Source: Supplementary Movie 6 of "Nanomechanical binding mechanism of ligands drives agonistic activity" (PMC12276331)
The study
The authors compare subclasses of the anti-human CD40 antibody ChiLob 7/4 with the natural trimeric ligand CD40L, using single-molecule force spectroscopy on cells and high-speed atomic force microscopy (HS-AFM) of purified molecules, to examine how each interacts with the receptor CD40.

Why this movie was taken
It is one of two movies of hIgG1, the subclass chosen for its flexible hinge, with the soluble extracellular part of human CD40. No cells are present: the proteins were pre-mixed (1:2), placed on nickel-treated mica and imaged in buffer. There is no fluorescence; colour is AFM height, normally brighter for taller. The authors' y-shaped outline marks the antibody (two Fab arms and Fc); the white dot and magenta diamonds at its ends are not explained, but probably distinguish Fc from Fabs. Dashed circles mark CD40 assemblies; the colour key is purple for a one-arm bond, magenta for a two-arm bond, white for unbound. Single panel. Printed clock 0.000 to 11.310 s, 40 frames (about 0.29 s apart if evenly spaced). Scale bar 10 nm.

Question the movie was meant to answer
How are the antibody and nearby CD40 assemblies positioned relative to each other, and does this change over time?

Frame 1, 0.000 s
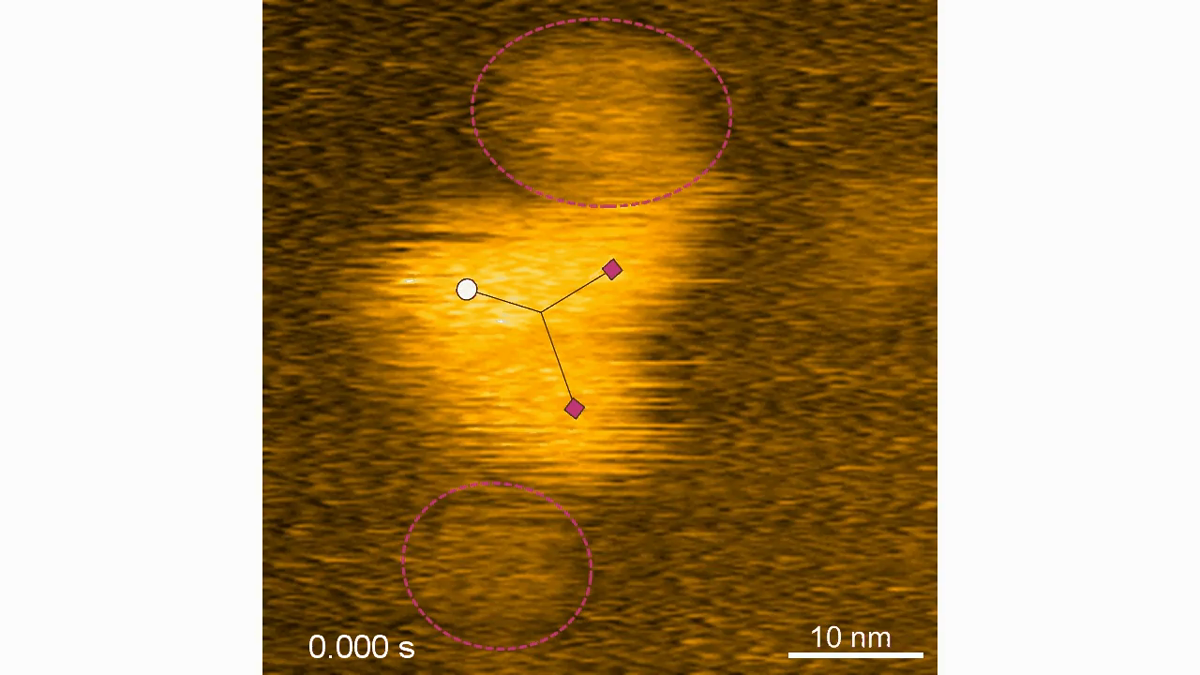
The system is one hIgG1 antibody with the soluble outer part of its receptor, CD40. An IgG has two Fab arms, each able to grip one CD40, joined to the Fc by a flexible hinge. On B cells and dendritic cells, CD40 signals when receptors cluster. Trimeric CD40L gathers three at once, whereas an antibody can bridge only two with its Fabs, and its hinge governs how far apart those can be. Without cells, this movie cannot show signalling; it tests binding geometry and its stability over time. Nickel-treated mica probably holds the proteins loosely enough to move.

At the start, the authors' colour key assigns both CD40 assemblies to a two-arm bond. The antibody is the tallest object, its outlined Fabs splayed by roughly 100°, one toward each assembly, with the presumed Fc pointing away from both. The larger, taller assembly merges with the antibody mass, consistent with contact; the lower one is faint and separated by a shallow gap, so its link is less directly visible. CD40 may lie flatter or move during scanning there. Both assemblies look wide for a single slender ectodomain, suggesting several copies, though tip broadening and motion also enlarge them. The Fab domains themselves are not resolved, so the arm positions rest on the authors' outline.

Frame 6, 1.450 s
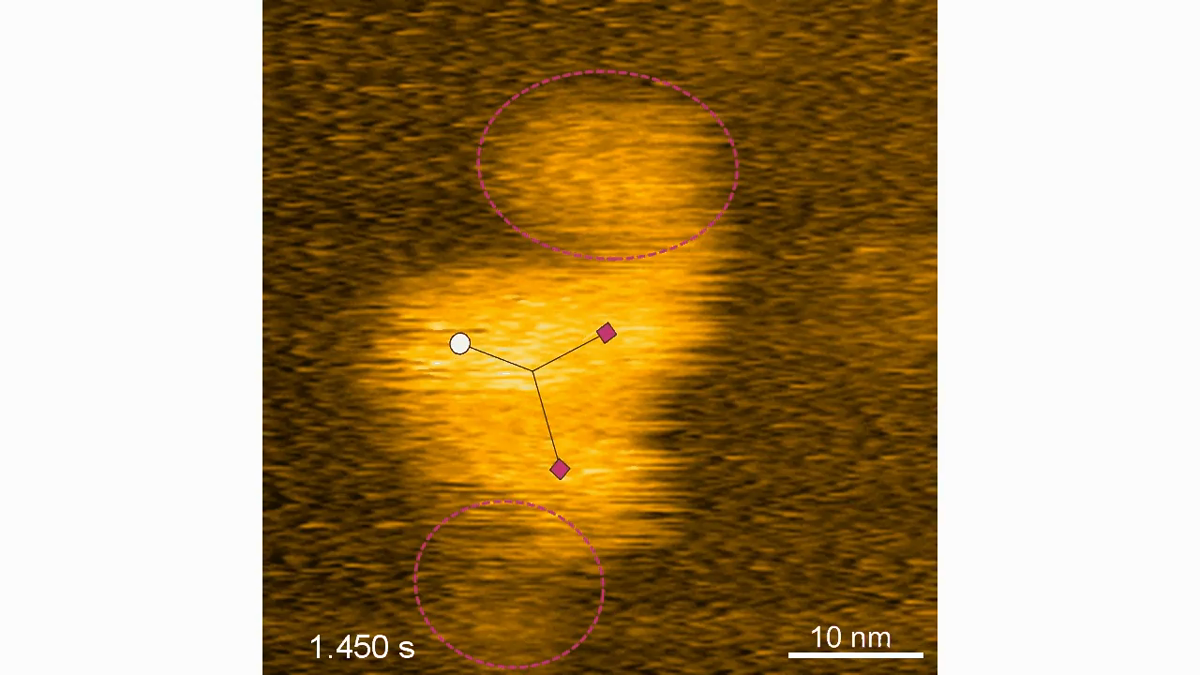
The antibody and the larger CD40 assembly keep their arrangement for these 1.45 s, as expected if a Fab holds CD40 for longer than this. Both shift about 4 nm the same way, and a raised bridge still joins them on the side of the upper Fab. A faint object off to the side, about 30 nm away, shifts with them, so this is probably sample or scanner drift rather than the complex walking across mica.

The lower link remains less certain. The antibody now reaches the edge of the lower assembly's outline, but that outline has followed the drift only partly. The faint material itself has kept pace, staying about 19 nm from the antibody's centre, so the lower CD40 has not been drawn closer. At 0.580 s the authors briefly assign the two-arm bond to a small bulge beside the lower Fab while the faint assembly persists below it; one frame cannot separate arm motion from uncertain tracking.

The drawn Fab angle stays near 100° while the whole y turns by up to 10°, so it is probably a rigid template and cannot show hinge stiffness.

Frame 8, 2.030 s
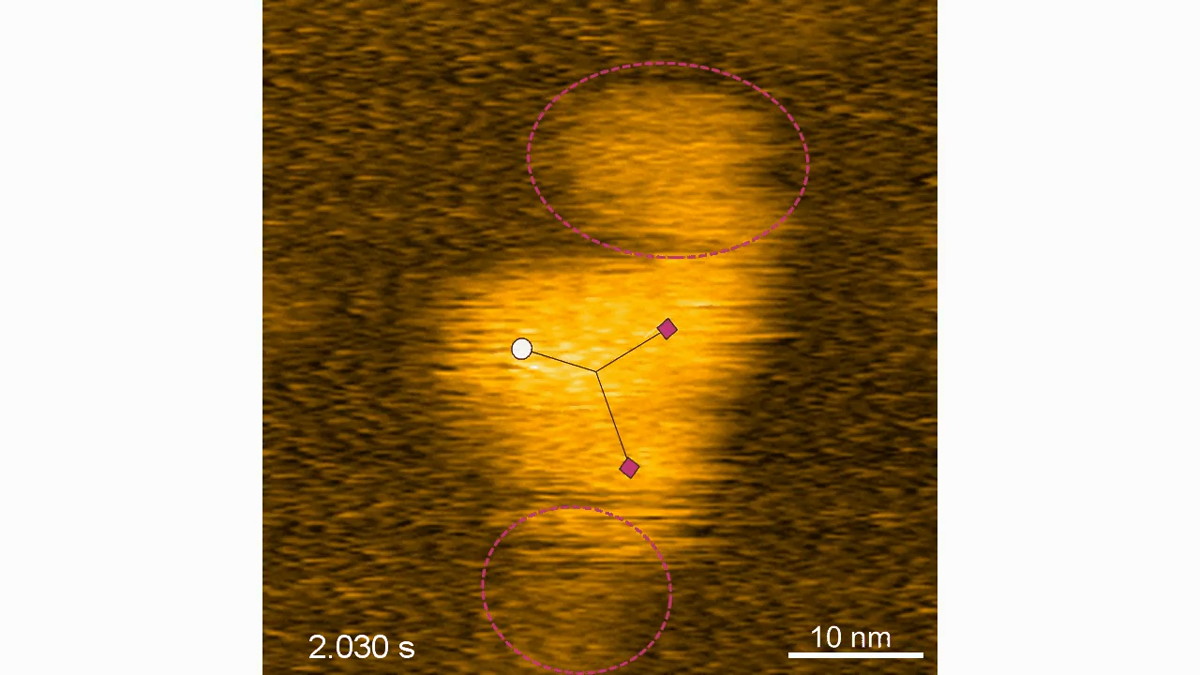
The antibody and both CD40 assemblies keep their relative arrangement, with both assemblies still keyed as two-arm bonds. All three barely move up to 1.740 s, then shift together by 4 to 5 nm by 2.030 s. The faint object beside them leaves view in the same direction, so the jump was probably in the scanned field rather than in the complex. A common shift therefore cannot prove that a Fab is pulling CD40 along. Unlike before, the lower outline now follows fully, so its earlier lag was probably uncertain tracking.

The raised bridge between the antibody and the larger assembly persists, consistent with a bond outlasting 2 s, although adsorption to mica could also keep them adjacent. Ragged raised material reaches into the lower assembly, but its streaks change from scan to scan, so the lower Fab end is probably mobile. The drawn y turns back about 4° to its starting orientation without opening, still no measure of hinge bending.

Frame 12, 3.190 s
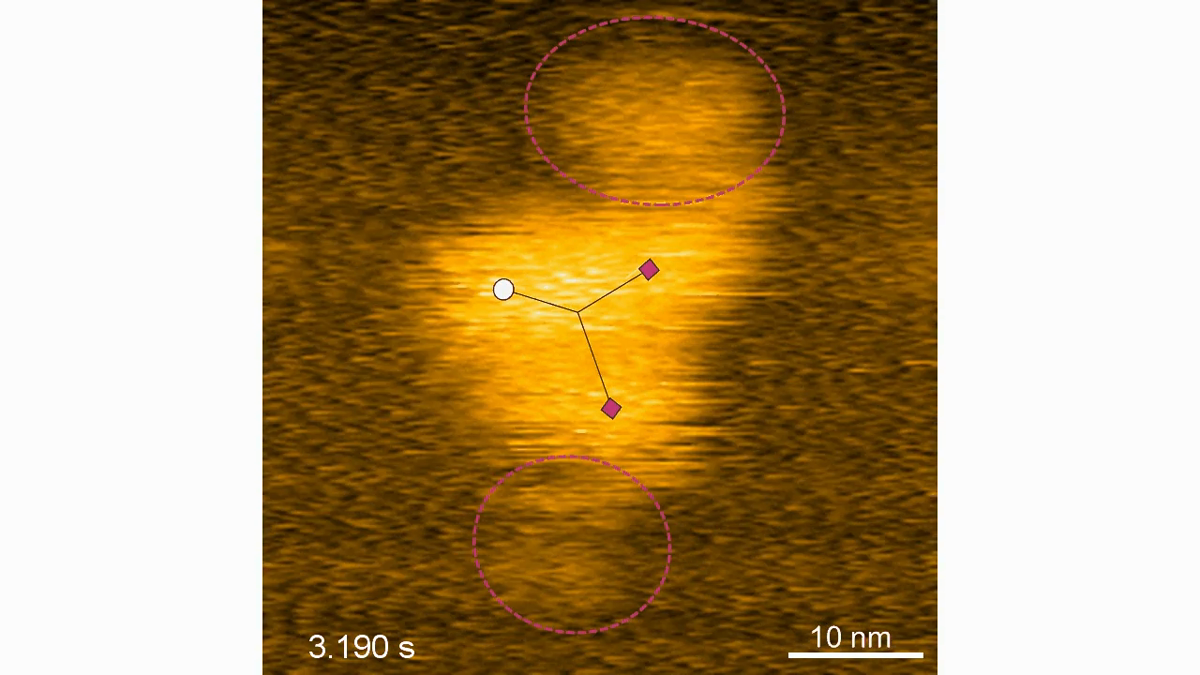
The antibody holds the two CD40 assemblies apart without measurable rearrangement, as expected if both Fab contacts last beyond 3 s, though adsorption to mica could do the same. All three jump about 3 to 4 nm together by 2.320 s, then nearly stop. Through this their spacing holds: the assemblies' outlined centres stay about 33 nm apart, and at 3.190 s each sits 16 to 17 nm from the antibody's drawn centre. Faint raised material at the edges of the field stays level with the antibody through the jump, which favours field drift over a joint slide, although the edges cut most of it off.

The drawn Fab ends are only about 11 nm apart, so each Fab probably grips the near side of its assembly, with the remaining CD40 extending outward.

The bridge to the larger assembly persists. The lower outline swings about 3 nm aside at 2.900 s and returns, but the faint CD40 material does not measurably move, so this is tracking uncertainty rather than release. The drawn y translates without turning or opening.

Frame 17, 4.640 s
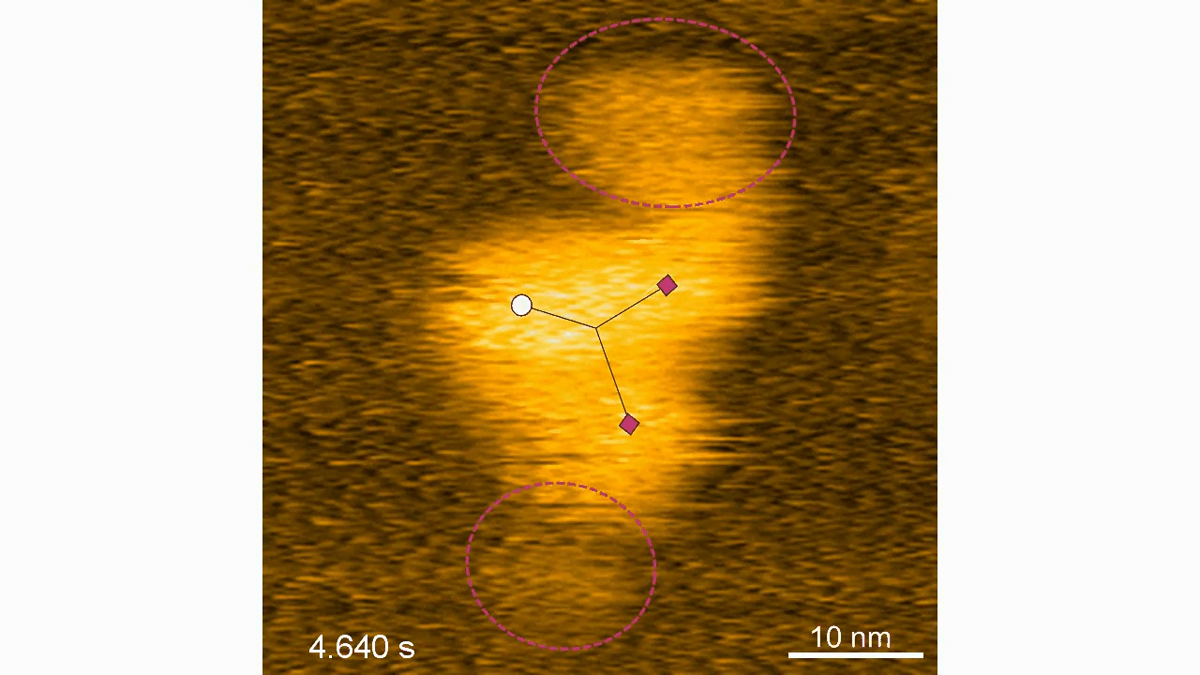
Both CD40 assemblies stay beside the antibody and remain keyed as two-arm bonds, so the authors see no release up to 4.640 s. The whole group jumps 4 to 5 nm toward the lower assembly at 3.480 s, holds, then goes most of the way back by 4.060 s. A joint excursion that largely reverses, and that faint material at the field edge shares, is better explained by a field offset than by the complex sliding on mica, and makes the slide reading of the earlier jumps less likely.

The antibody's height profile now tapers into something closer to three lobes, with shallow notches between the drawn arms. This gives the y some support beyond the outline, although steadier imaging could also sharpen it. The upper link narrows to the side of the upper Fab, where a single-arm contact would be expected.

The upper assembly stays 16 to 17 nm from the antibody's centre, while the lower outline varies from 16 to 19 nm. The faint lower material itself stays near 18 to 19 nm to within 1 to 2 nm, so that wider range comes mostly from the outlining and is not evidence of a flexible tether.

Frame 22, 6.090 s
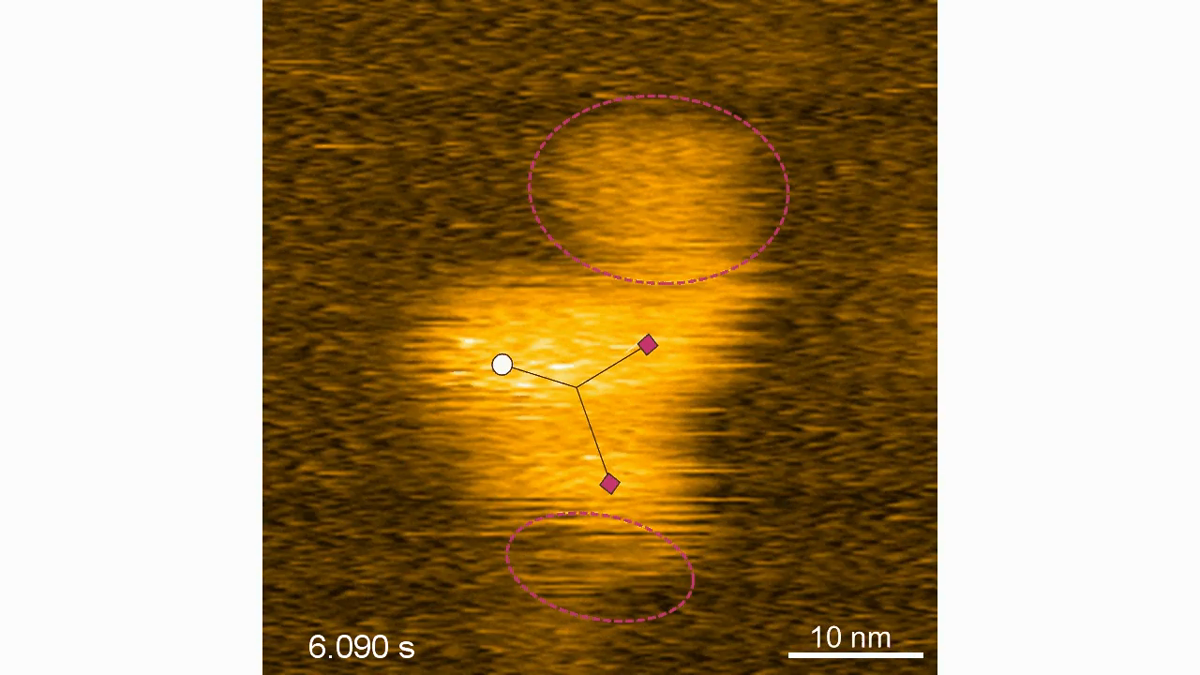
The lower Fab lets go of its CD40 and rebinds, according to the authors. At 5.510 s their key marks that Fab and its assembly unbound and the upper link a one-arm bond. By 5.800 s both are back to a two-arm bond. Losing one Fab while the other holds is how a bivalent antibody can rebind quickly, because the freed arm stays close to its target. The upper bridge does persist throughout.

The height data do not show the CD40 leaving: at 5.510 s its faint material is still 18 to 19 nm from the antibody's centre and no fainter than at 3.190 s, when it was scored as bound. What moves is the raised lower Fab end. It reaches into the assembly at 5.220 s, swings about 3 nm away from the Fc side at 5.510 s and has partly returned by 5.800 s. A brief release could look like this, but the Fab end was in a similar place at 4.930 s, scored as bound. After rebinding, the outline sits only 13 to 15 nm away and flattens by 6.090 s, yet the faint material stays where it was, so the outline probably encloses the mobile Fab end rather than CD40 drawn inward.

The diamonds change with binding state, which strengthens the view that they mark Fabs and the white dot the Fc.

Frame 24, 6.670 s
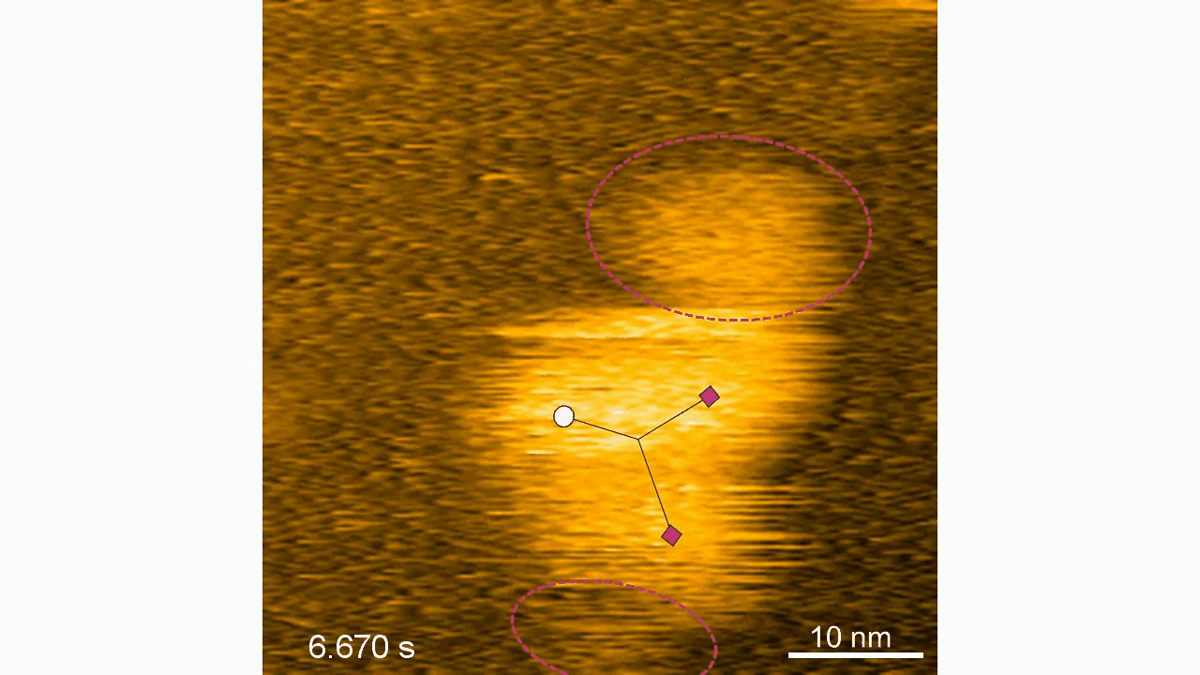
The antibody keeps both CD40 assemblies beside it, and the authors still key both links as two-arm bonds, so the rebinding they assign at 5.800 s has lasted nearly 0.9 s. The whole group shifts about 6 nm over the interval. By 6.380 s the upper assembly has swung about 2 nm sideways relative to the antibody, and by 6.670 s the antibody has caught up, restoring their spacing to 16 to 17 nm. A flexible hinge could allow such a swing, but line-by-line imaging of a drifting field would shear the group in the same way. The raised bridge persists, so nothing suggests this Fab let go.

The lower assembly's outline is redrawn large and round at 6.380 s, enclosing the faint outer material, so its earlier flattening was probably an outlining choice rather than CD40 being drawn inward. It then runs out of the field, hiding its true extent. Ragged streaks around the lower Fab suggest that this end remains mobile.

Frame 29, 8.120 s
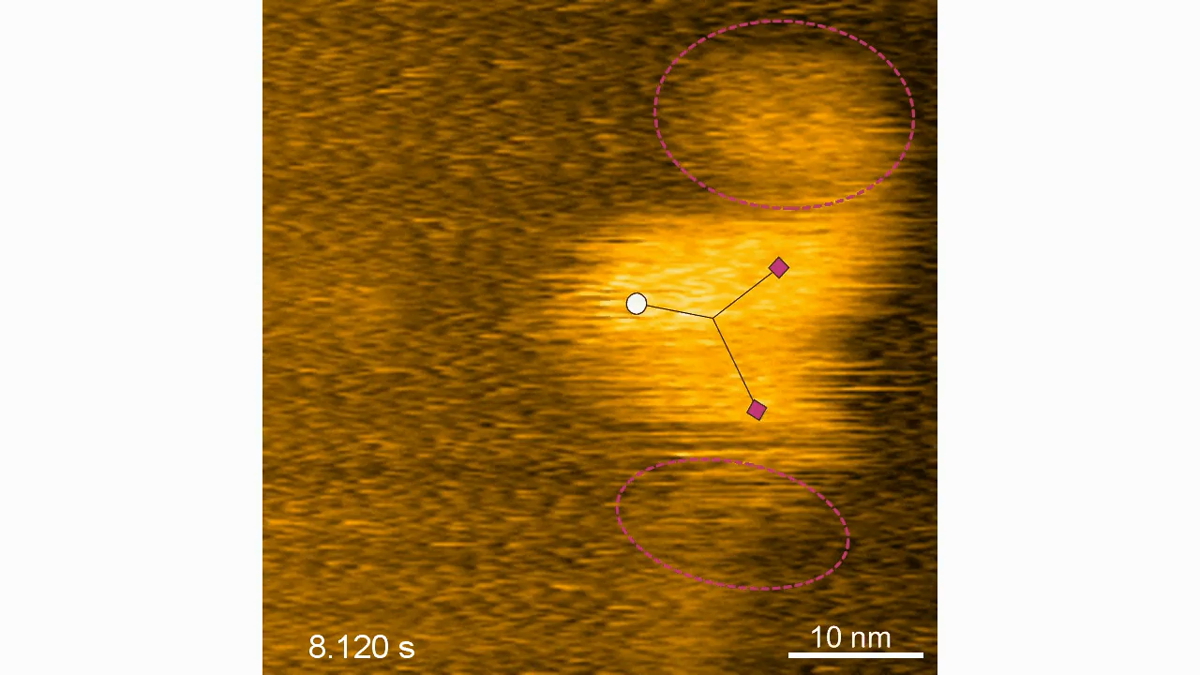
The lower Fab loses its CD40 and regains it a second time, according to the authors, but this loss cannot be tested here. At 7.250 s they draw no lower assembly and key only a one-arm bond above; by 7.540 s both links are two-arm bonds again. At 7.250 s drift has brought the field edge to 16 to 17 nm below the antibody's centre, so the place where the faint CD40 lay, 18 to 19 nm away, is mostly out of view. At 7.540 s the field has moved back and faint material is there again. The CD40 may therefore never have left, although a brief release and regrip by the Fab would look the same. The raised bridge to the upper assembly persists.

By 8.120 s the lower outline is fully in view, yet it covers mainly the gap beside the Fab end and the near part of the faint CD40.

The group shifts about 11 nm overall, mostly in two jumps. A separate object at the field corner vanishes with the first, favouring drift. From 7.540 s the drawn y and upper outline keep exactly the same spacing, as if moved as one unit, but the raised upper material itself also stays within about 2 nm of its usual place. At the end the y turns about 6° without opening, and the lower outline swings the same way.

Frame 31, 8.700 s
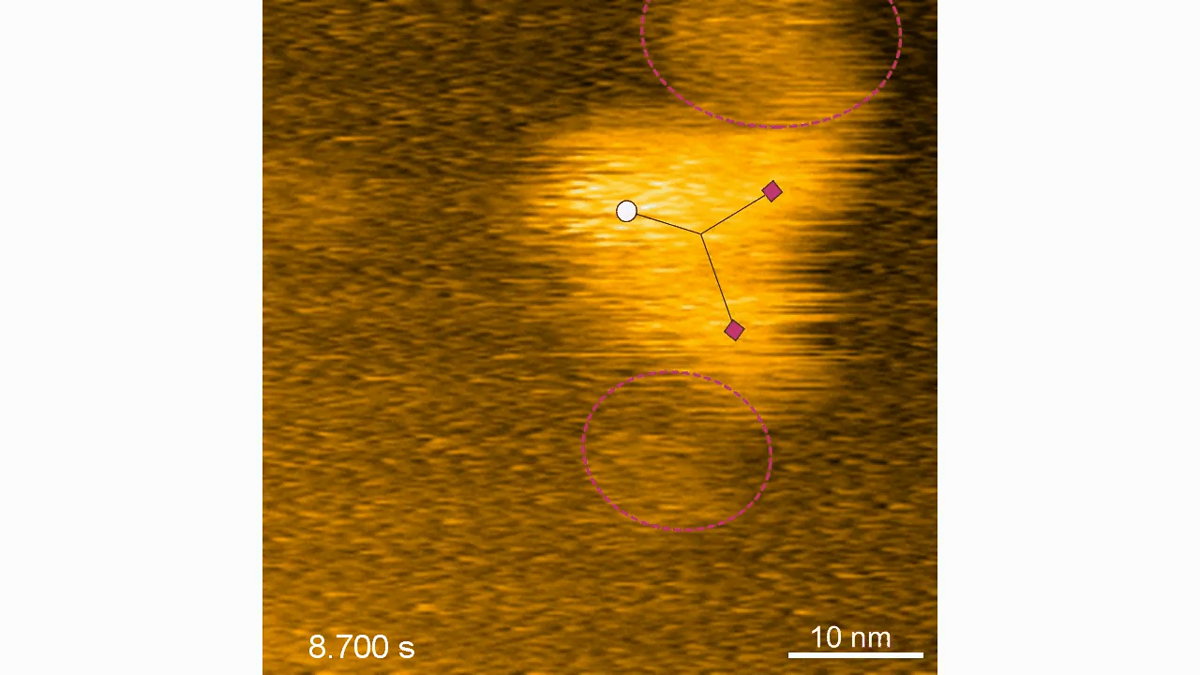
The antibody stays attached to both CD40 assemblies according to the authors' key, so the second rebinding at the lower Fab has now lasted about 1.2 s, about as long as the first. At the upper contact the raised bridge persists, though the field edge now cuts through that assembly. The whole group jumps nearly 7 nm by 8.410 s and then moves only about 2 nm, again probably drift.

The lower Fab end is the mobile part, rather than the CD40. Its ragged raised end swings about 3 to 4 nm away from the Fc side between 8.410 and 8.700 s, while the faint CD40 material below stays 18 to 19 nm from the antibody's centre. The authors' outline does something else: it flattens around the ragged Fab end, about 14 nm from the centre, then becomes round at 16 nm and moves roughly 3 nm toward the presumed Fc side, back over the faint material. So this is a change in what was outlined, not a pull and release of CD40. The y turns back about 6° to its usual orientation while its Fab angle stays near 100°, so it shows no hinge opening.

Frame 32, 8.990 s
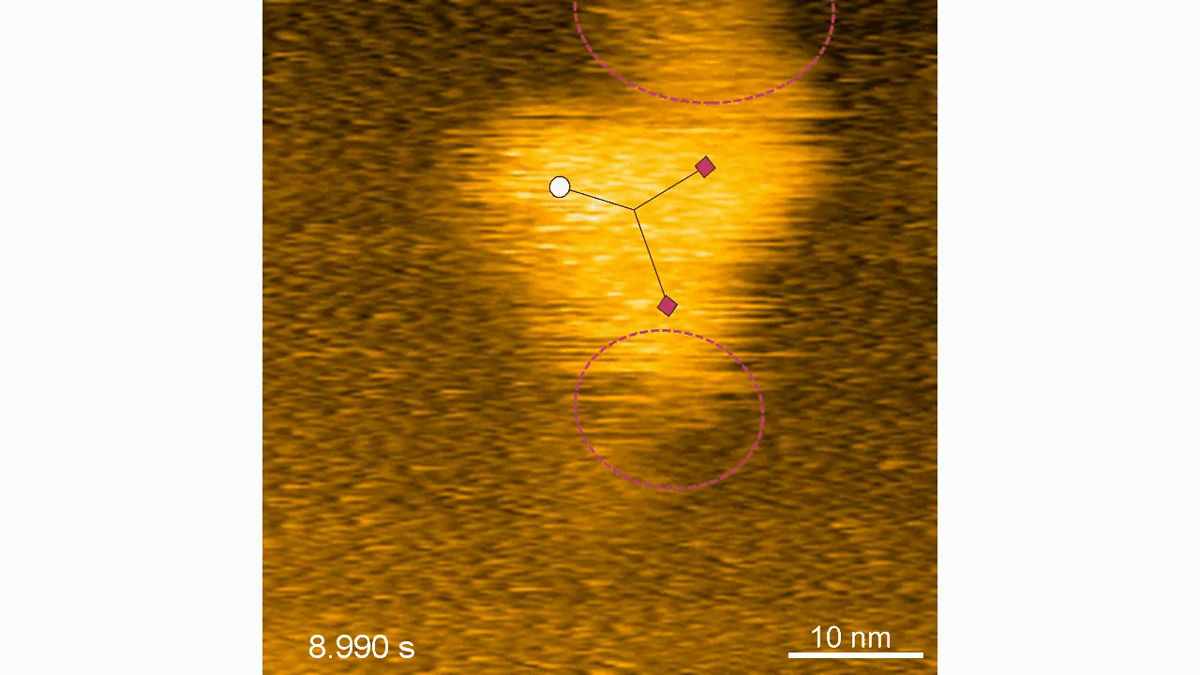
The antibody keeps both CD40 assemblies in place while the authors' outline of the lower one moves. The antibody and upper assembly shift together by about 5 nm, probably drift again. The lower outline follows only about 3 nm of this, so relative to the antibody it lies nearly 5 nm farther from the presumed Fc side, its centre about 15 nm from the antibody's centre instead of 16. The faint CD40 material does not make this swing: it stays 18 to 19 nm from the antibody's centre on the Fc side of the lower Fab, now partly outside the outline. Nothing therefore shows CD40 pivoting on its Fab.

Raised material from the lower Fab runs unbroken into the near side of the outline, where a shallow gap lay before. Ragged material already projected beyond that Fab, outside the earlier outline, so the redrawn outline probably encloses the Fab end. The authors still key two-arm bonds, extending the second rebinding to about 1.45 s. The drawn y neither turns nor opens, giving no sign of hinge motion.

